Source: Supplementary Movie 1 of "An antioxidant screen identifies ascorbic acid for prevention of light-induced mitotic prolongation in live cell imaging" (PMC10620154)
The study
The authors film dividing human RPE1 cells (non-transformed, diploid) by fluorescence microscopy, vary how much excitation light the cells receive, and test culture and medium conditions that might change the cells' response to it.

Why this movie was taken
It compares two illumination settings, labelled low (left) and high (right). The high setting uses 488 nm light at more than 6 times the laser power and 4 times the exposure time of the low one; 561 nm settings are the same. No drug or additive is described for this movie. Cells stably express H2B-mNeonGreen (green, chromosomes) and γ-tubulin (TUBG1)-mRuby2 (red, centrosomes). Spinning disk confocal, 40× oil objective, stacks of 21 planes 1 µm apart, every 3 min. The printed clock runs from −45 to 39 min; 0 is nuclear envelope breakdown. The file has more frames than time points, so images repeat, and text on screen names some events. Green brightness should not be compared between panels as a protein level. Scale not stated.

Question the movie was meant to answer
Do chromosome and centrosome behaviour, and their timing, differ between the two illumination settings, and if so how?

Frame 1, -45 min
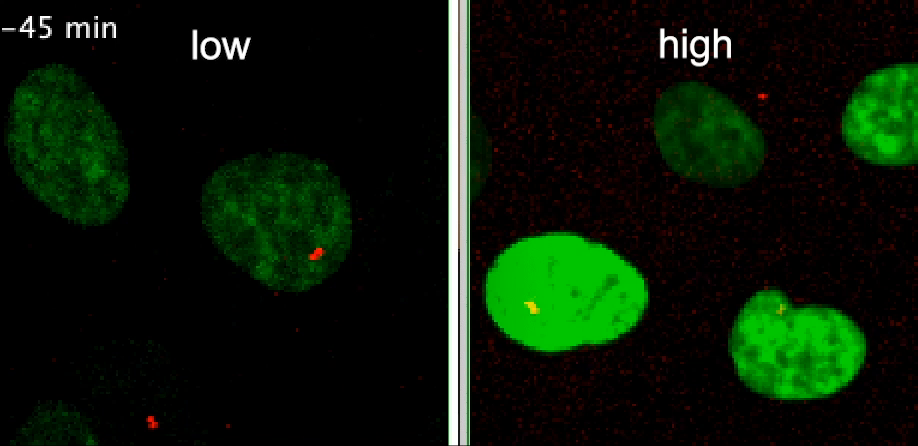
These RPE1 cells are still in interphase, and those about to divide are probably in late G2, since the clock places nuclear envelope breakdown 45 minutes ahead. H2B-mNeonGreen fills smooth-edged, intact nuclei in both panels, with no condensed chromosomes. Darker patches, where chromatin is sparse, are probably nucleoli in part. In the brightest high-light nucleus the signal is near saturation, so early condensation would be hard to judge there.

γ-Tubulin, which nucleates microtubules, marks the centrosomes. In the central low-light cell they form a compact double spot over the nucleus, and the large high-light nucleus carries a similar small cluster, so duplicated centrosomes, if that is what these are, have not yet separated. A neighbouring high-light cell holds its centrosome in a notch of its lobed nucleus, consistent with the usual tethering of centrosome to nuclear envelope.

Normally, CDK1 and PLK1 activity rises, the centrosome linker dissolves, and the motor Eg5 pushes the centrosomes apart while chromosomes condense. After envelope breakdown, a bipolar spindle captures and aligns the chromosomes, and the checkpoint delays anaphase until kinetochores are attached. The experiment asks whether a larger dose of 488 nm light, which can generate reactive oxygen species and damage DNA, disturbs these steps or their timing.

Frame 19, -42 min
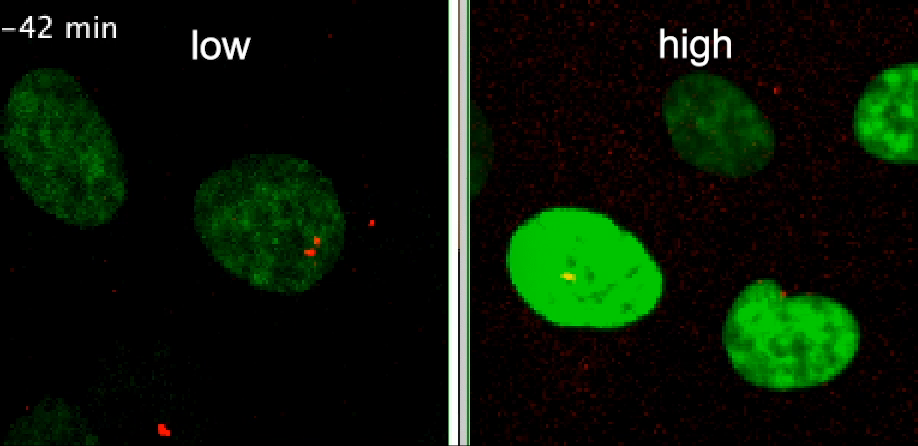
The low-light central cell may be loosening the link between its two centrosomes. The γ-tubulin foci that touched before now sit slightly apart over the nucleus, with a thin gap between them. This is still far from the wide spacing of prophase separation, and interphase centrosomes can drift apart and rejoin, so one time point cannot show that NEK2-driven linker loss or Eg5 pushing has begun. The pair may also simply have turned relative to the viewing axis.

In the high-light cell, the γ-tubulin signal stays one compact cluster but lies closer to the nuclear centre, while the nucleus has shifted and changed outline more than its neighbours. Microtubule motors and actomyosin probably move the nucleus and centrosome, as in other motile RPE1 cells. The lobed neighbour keeps its centrosome in the notch, supporting tethering.

H2B shows intact nuclei without clear condensation, so no light-dependent difference can be claimed yet.

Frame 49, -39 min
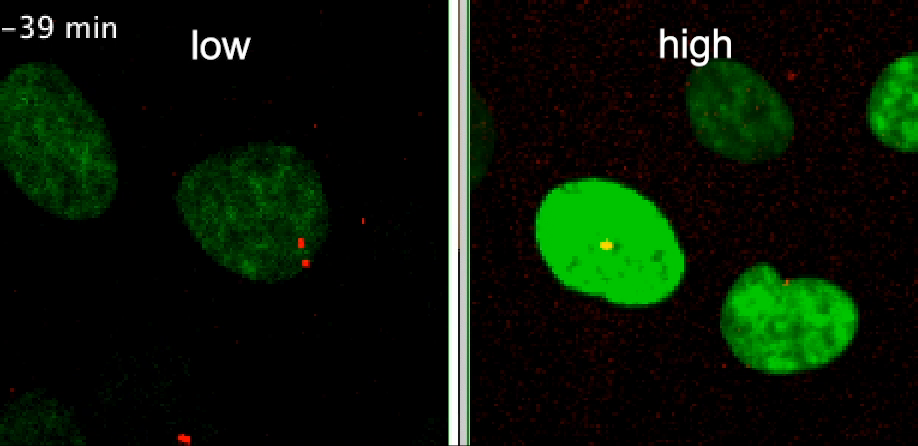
The low-light central cell's two centrosomes keep moving apart. The gap between its γ-tubulin foci has widened again, for the second interval in a row, and the pair now sits nearer the nuclear rim. This favours loosening of the NEK2-sensitive linker, perhaps with early Eg5 or dynein pulling, over a single chance rotation. The spacing is still small relative to the nucleus, though, so drift of an interphase pair remains possible.

The high-light cell's centrosomes stay together as one compact γ-tubulin cluster, now near the middle of the nucleus in projection, although two foci stacked in depth would look the same. Its nucleus has moved and tilted, and its H2B-poor patches have rearranged. The cluster travelled with it, consistent with a motor-based link to the envelope. Part of the shift is shared by neighbours and may be stage drift.

H2B shows intact envelopes and no clear condensation. The centrosomes now differ between panels, but one cell each cannot tie that to light.

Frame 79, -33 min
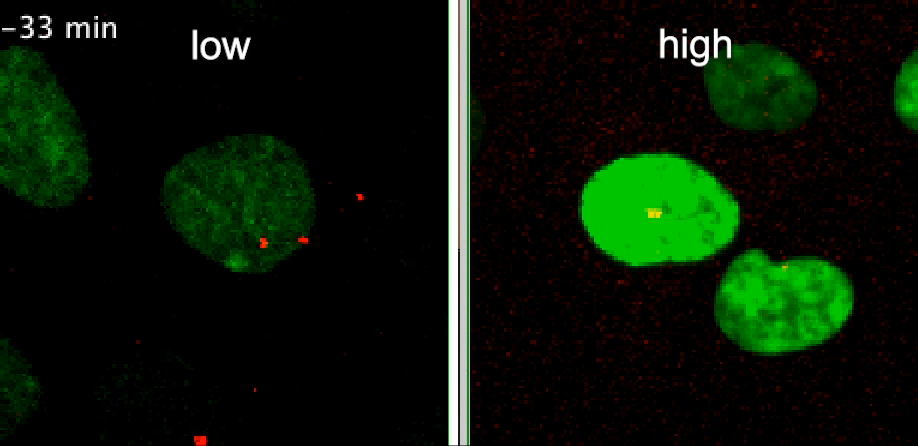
The low-light cell's centrosomes separate in fits and starts. The two γ-tubulin foci first drew closer at −36 min, then moved apart to about a quarter of the nuclear width, roughly twice their −39 min spacing. One focus sits at the nuclear rim and the other further in over the nucleus. The earlier reading of steady widening was therefore too simple. Back-and-forth movement fits a weakened linker, with dynein pulling and Eg5 pushing on each centrosome's microtubules, but interphase wandering or a turn of the pair in depth could look the same.

The high-light cell's centrosomes stay together. The γ-tubulin cluster lengthens slightly into two touching foci, so both are probably present and still linked. Its nucleus rotates and moves toward the lobed neighbour, with the cluster still near its centre.

The low-light nucleus has gained a small H2B-dense patch near its edge, but chromatin elsewhere is not clearly condensed, and saturation hides early condensation in the high-light nucleus.

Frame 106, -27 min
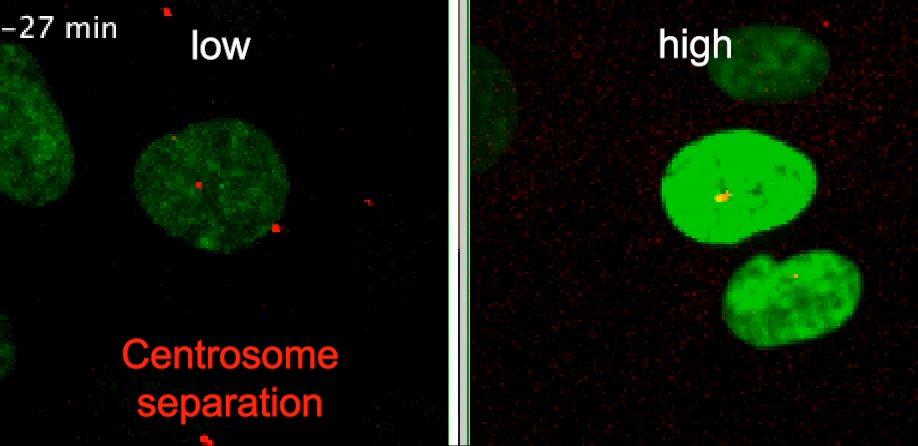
The low-light cell has now committed to separating its centrosomes. The two γ-tubulin foci move from about a quarter of the nuclear width apart to nearly half by −30 min, when the authors' label appears, and to more than half by −27 min. One centrosome stays at the nuclear rim while the other travels inward across the nucleus in projection. This sustained widening makes the earlier alternatives, a chance turn or interphase wandering, much less likely. With the linker presumably dissolved, Eg5 probably slides antiparallel microtubules apart, while dynein on the envelope may pull the moving centrosome along the nuclear surface.

In the high-light cell, the paired foci remain touching. Its nucleus travels well past its neighbours' small shifts, so this is mainly cell or nuclear movement, and the centrosomes go with it. Separation is therefore later here relative to envelope breakdown, but one cell per setting cannot tie that to light.

The low-light chromatin stays largely diffuse, so separation precedes obvious condensation in this cell; saturation still obscures condensation in the high-light nucleus.

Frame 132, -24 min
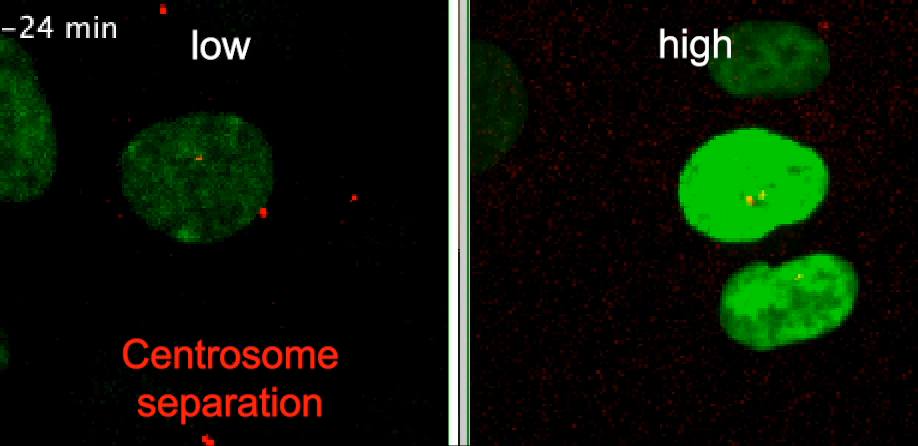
The low-light cell's centrosomes hold their wide spacing, still a little over half the nuclear width, rather than moving farther apart. The rim centrosome keeps its place on the nucleus, while the other shifts sideways across it, so the axis between them turns. Probably Eg5 pushing is now balanced, while envelope dynein steers the mobile centrosome along the curved nuclear surface; movement in depth could hide further separation. That centrosome's γ-tubulin signal is weaker, but with such a small spot this need not mean protein loss.

The high-light cell's paired centrosomes now show a narrow gap, about a tenth of the nuclear width apart. This is the first hint of linker loosening here, roughly 18 minutes after a similar gap in the low-light cell, although the low-light cell's early reversals show that a small gap can close, and a turn of the pair would look similar.

Low-light H2B has a few denser spots near the nuclear rim but no clear chromosome threads, and both nuclei remain intact.

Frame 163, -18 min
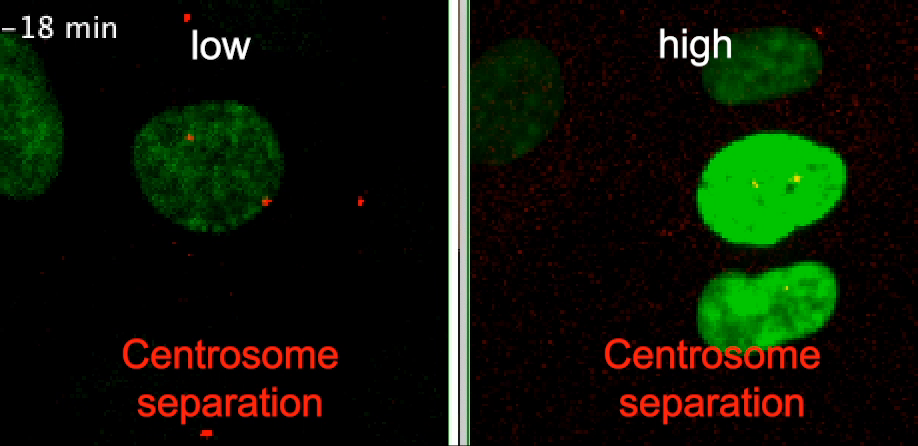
The high-light cell has now started separating its centrosomes. Its two γ-tubulin foci widen from about a tenth of the nuclear width apart to slightly more at −21 min, then jump to over a quarter by −18 min, when the authors' label appears. The narrow gap at −24 min therefore probably was early linker loosening, with Eg5 now sliding the pair apart. The label comes 12 minutes later than in the low-light cell, relative to envelope breakdown. Light could contribute, but separation is known not to be strictly coordinated with breakdown and can occur in prophase or prometaphase [PMC7262599].

The low-light centrosomes spread further, to about two-thirds of the nuclear width, so the hold at −24 min was only a brief pause. The mobile centrosome's γ-tubulin signal brightens, then weakens again, arguing against steady protein loss.

Low-light H2B keeps the same even texture as in the preceding half hour, so separation is far advanced in this cell before condensation can be seen. Both nuclei remain intact, and saturation still hides the high-light chromatin.

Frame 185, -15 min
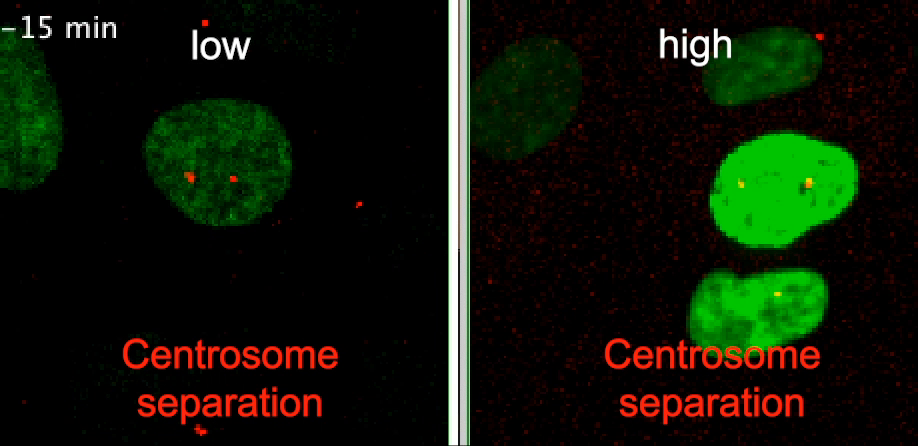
The low-light cell's centrosomes are rearranging over the nucleus. Their γ-tubulin foci fall from about two-thirds of the nuclear width apart to less than a third, and the centrosome that sat at the rim now lies well inside the nuclear outline. The pair could be tilting into depth toward opposite faces of the nucleus, with dynein on the envelope moving them. They could instead be truly closing up: work in U2OS and RPE1 cells shows that prophase separation is reversible and that forces opposing Eg5 push centrosomes toward the centre beneath the flat nucleus [PMC7262599]. The projected distance cannot separate the two.

The high-light cell keeps separating its centrosomes, from over a quarter to nearly half the nuclear width. One centrosome roughly keeps its place on the moving nucleus while the other travels outward, consistent with Eg5 pushing against an anchored partner. The late start is therefore not a stalled separation.

Low-light H2B still shows no threads and no coarser texture. Both nuclei remain intact.

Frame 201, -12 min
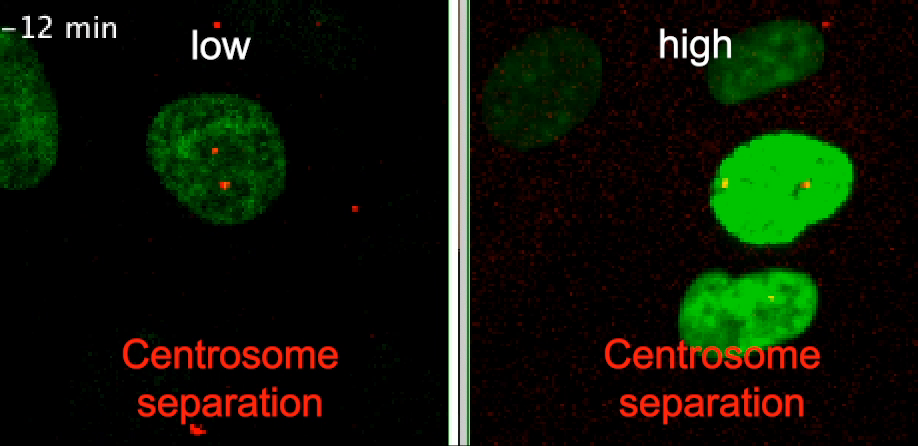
The low-light cell appears to be entering visible chromosome condensation. Its H2B signal, fairly even at −15 min, now gathers into coarser streaks and curved bands with darker gaps between them, and brightens by about a tenth over the nuclear interior, as expected when rising CDK1 activity and condensin II compact chromatin in prophase. Individual chromosomes are not resolved, and the envelope still looks intact. This is the first rise in H2B texture above its earlier range, although a turn of the nucleus could add to the change.

Its centrosomes stay about a quarter of the nuclear width apart, but their axis swings by nearly a quarter turn. Such mobility suggests dynein and microtubule forces are still repositioning them. The short projected spacing fits a pair tilted in depth, but true closing remains possible.

The high-light cell's centrosomes spread further, from nearly half to over half the nuclear width. The outward-moving one reaches the nuclear rim while its partner barely moves, consistent with continued Eg5 pushing, and the two now lie on opposite sides of the nuclear centre. In projection they are wider apart than the low-light pair, so the late start has not prevented separation. Saturation still hides condensation there.

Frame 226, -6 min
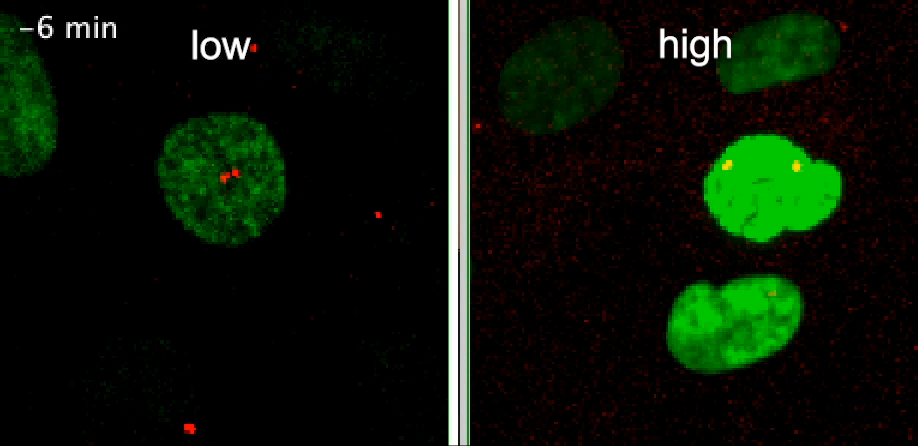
The low-light cell's two centrosomes now nearly overlap in projection. The γ-tubulin foci keep their spacing at −9 min while their axis turns again, then fall to about a tenth of the nuclear width apart by −6 min, near the nuclear centre. Centrosomes on opposite faces of the nucleus would look like this, and RPE1 cells are known to place them on the shortest nuclear axis before envelope breakdown [PMC10791920]. True re-closing beneath the nucleus is not excluded. Its H2B has changed from streaks to fine granules throughout, consistent with continuing prophase condensation, though no threads are resolved.

The high-light cell's centrosomes stay wide apart, with one just beyond the chromatin edge at −9 min, then settle at half the nuclear width. They no longer sit opposite each other in projection: both shift toward one side of the nucleus, so the angle between them, seen from its centre, falls from nearly 180° to about 110°. The nucleus becomes more lobed, with a notch beside one centrosome, possibly from dynein and microtubules pulling on the envelope. Its projected area shrinks by about a tenth, against about 5% in low light, probably prophase rounding. Thin dark lines in the saturated H2B may be gaps between condensing chromosomes. Neither envelope has visibly broken down.

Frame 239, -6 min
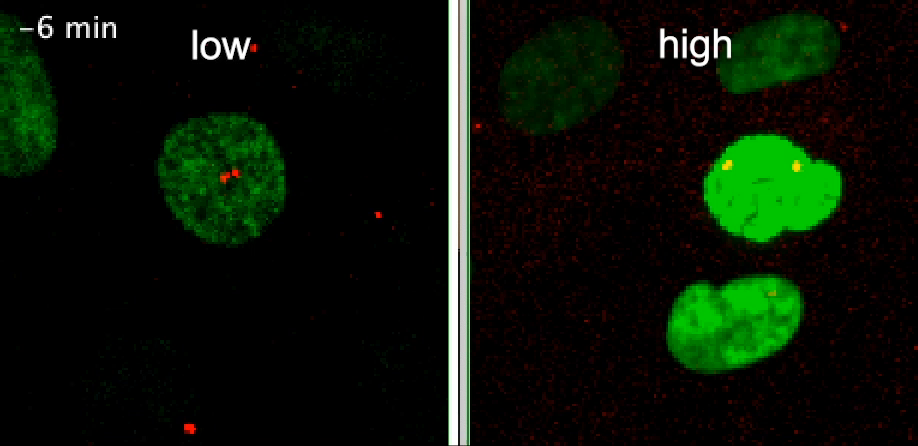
Neither cell has moved on, because the clock still reads −6 min and this is the same time point shown again. The unchanged γ-tubulin foci and H2B pattern therefore say nothing about whether the cells paused.

Both cells remain in prophase or close to it, two imaging intervals before envelope breakdown. The low-light cell's centrosomes nearly overlap over the middle of a granular nucleus, while the high-light cell's sit about half a nuclear width apart over a lobed one. Whether the low-light pair is stacked in depth or has truly closed up is still open. The next time points should help: centrosomes on opposite faces of the nucleus should reappear well apart as the spindle forms and tilts, whereas a re-closed pair would have to separate again after breakdown.

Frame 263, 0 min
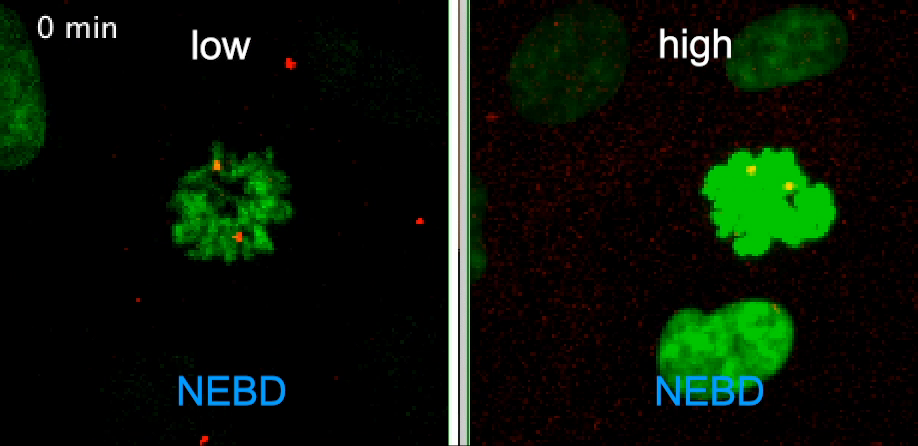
Both cells have now lost their nuclear envelopes and are entering prometaphase, so spindle microtubules can reach the chromosomes. In the low-light cell, H2B resolves into threads at −3 min with a clearing around the centrosomes, probably where microtubules indent or begin tearing the envelope. By 0 min the chromosomes form a ragged ring with arms pointing outward, as when microtubules and chromokinesins push arms away from a young spindle. The high-light chromatin goes from smooth-edged to knobbly, showing chromosome arms despite saturation. The shared zero is alignment, not evidence of equal timing.

The low-light centrosomes reappear apart, from a tenth of the nuclear width to over a quarter, then about 0.6, and sit on opposite sides of the chromosome ring. This fits a pair stacked in depth that is now tilting, although rapid re-separation remains possible. The high-light pair instead shortens from half to about a third of the width, with a chromatin gap opening beside one centrosome. Both of its centrosomes lie on the same side of the chromosome mass in projection, only about 80° apart seen from its centre. Such a pair would be a poorer start for a bipolar spindle, but the poles could also be separated in depth; projection cannot tell.

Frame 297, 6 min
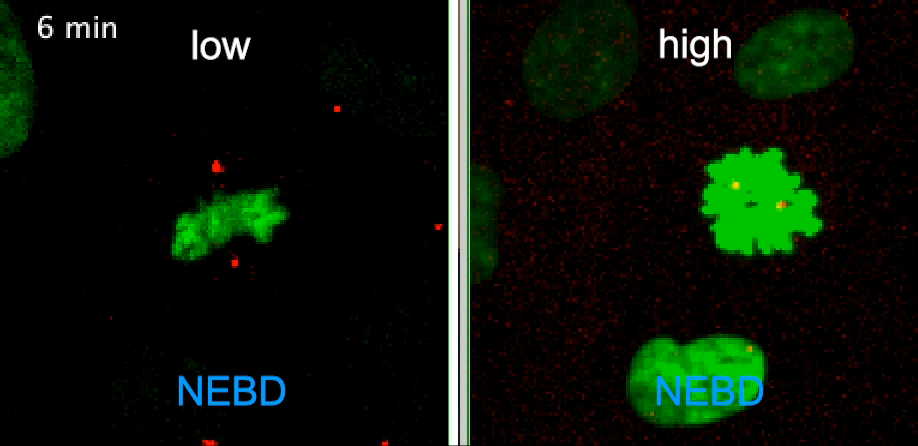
The low-light cell has built a bipolar spindle and gathered its chromosomes between the poles within 6 minutes of envelope breakdown. By 3 min its centrosomes sit outside the chromatin on opposite sides, about 40% farther apart than at 0 min, and they then stay close to that distance, as if spindle forces have roughly balanced. The H2B ring collapses into a thick clump with a stray arm, then a slightly bent band lying across the spindle axis. Kinetochore microtubules, CENP-E and chromokinesins probably drive this congression; the ragged band is not yet a tight metaphase plate.

The high-light cell shows no such plate. Its chromosomes stay in a rounded mass with arms pointing outward, and both centrosomes remain over it, at about a third of its width apart and then slightly more by 6 min, with a small chromatin gap between them. This could be a short, still-opening spindle with delayed congression, or a bipolar spindle seen nearly end-on. Only the first would be a real difference, and saturation hides inner chromosome positions.

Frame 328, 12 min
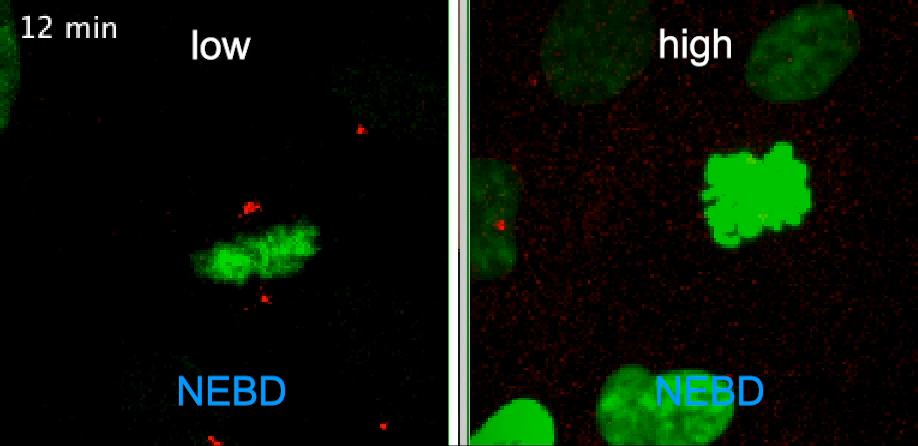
The low-light cell is close to metaphase alignment. Its H2B band first broadens and roughens at 9 min, with the γ-tubulin poles about a tenth closer together. By 12 min it is a straighter, narrower plate across the spindle axis, without obvious stray chromosomes. The brief broadening probably reflects spindle tilt or roll plus chromosomes still oscillating on kinetochore microtubules; the tightening fits most of them becoming bi-oriented, although attachment itself is not labelled. Sister chromatids have not separated.

The high-light cell still has no plate in this view. Its chromosomes form a slightly more compact, blocky mass with arms protruding, while its poles creep from about 0.4 to just over half the mass width apart and their axis turns. A short spindle that is slowly elongating would fit delayed congression, but a tilted spindle viewed through its plate remains possible. The γ-tubulin foci become hard to see by 12 min; overlap with saturated H2B prevents reading this as centrosome protein loss.

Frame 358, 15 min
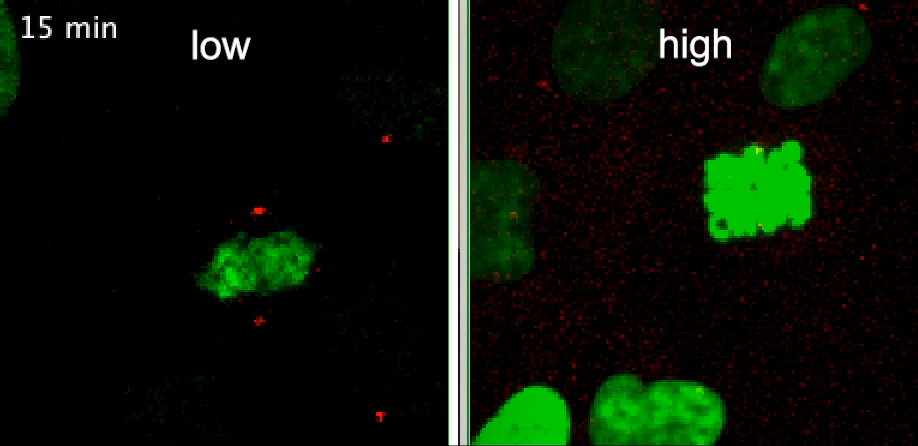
The low-light cell's spindle is lengthening while its plate loosens. The γ-tubulin poles are about a fifth farther apart, and the H2B band, compact at 12 min, is about a third thicker and dimmer at its core, with dark gaps. Simple spindle tilt should shorten the projected pole distance, so it does not easily explain both changes. Sister chromatids may be starting to part as separase cleaves cohesin, but no two chromatin masses are visible, and the band was as thick at 9 min, before the tight plate. Chromosome oscillation, or a spindle that tilted one way while the plate twisted, could look similar. Anaphase cannot be called yet.

The high-light cell's chromosomes form a squarer, more compact block, with fewer protruding arms and a few small gaps. Its γ-tubulin foci are clearer and reach opposite edges of the block, widening from just over half to about 0.7 of its width. Both centrosomes therefore persist on a bipolar spindle that is elongating or tilting into view. Chromatin still extends to both poles, as with incomplete congression, but an aligned plate on a strongly tilted spindle would also look this broad.

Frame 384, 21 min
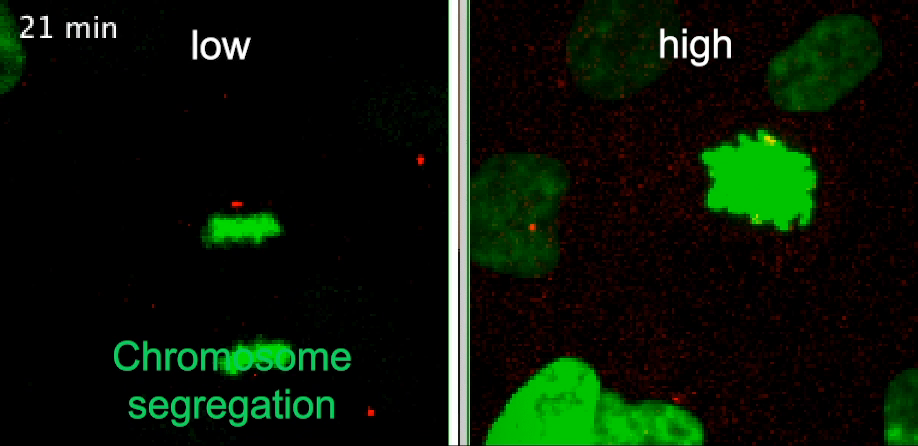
The low-light cell has entered anaphase and separated its sister chromatids. Between 15 and 18 min its H2B band splits into two masses, so the checkpoint was presumably satisfied, letting APC/C-CDC20 free separase to cleave cohesin. The loosened plate at 15 min may therefore have been the very start of this split.

The visible pole's distance to its chromatin roughly halves by 18 min and then holds, consistent with kinetochore-fibre shortening (anaphase A). Spindle elongation (anaphase B) must act in the same three minutes, because the two masses at 18 min are already about as far apart as the poles were at 15 min, with a pole still outside the visible mass. The masses move only about 15% farther apart by 21 min, so most of the separation is done within one imaging interval. Arms trailing toward the midzone at 18 min are drawn in by 21 min, with no obvious bridge left.

The high-light cell has not segregated its chromosomes by 21 min. Its poles stay at opposite edges of one broad, increasingly ragged mass. Unfinished congression with an active checkpoint is plausible, but saturation and tilt could hide an aligned plate. Anaphase is later in this cell, though one pair cannot establish light as the cause.

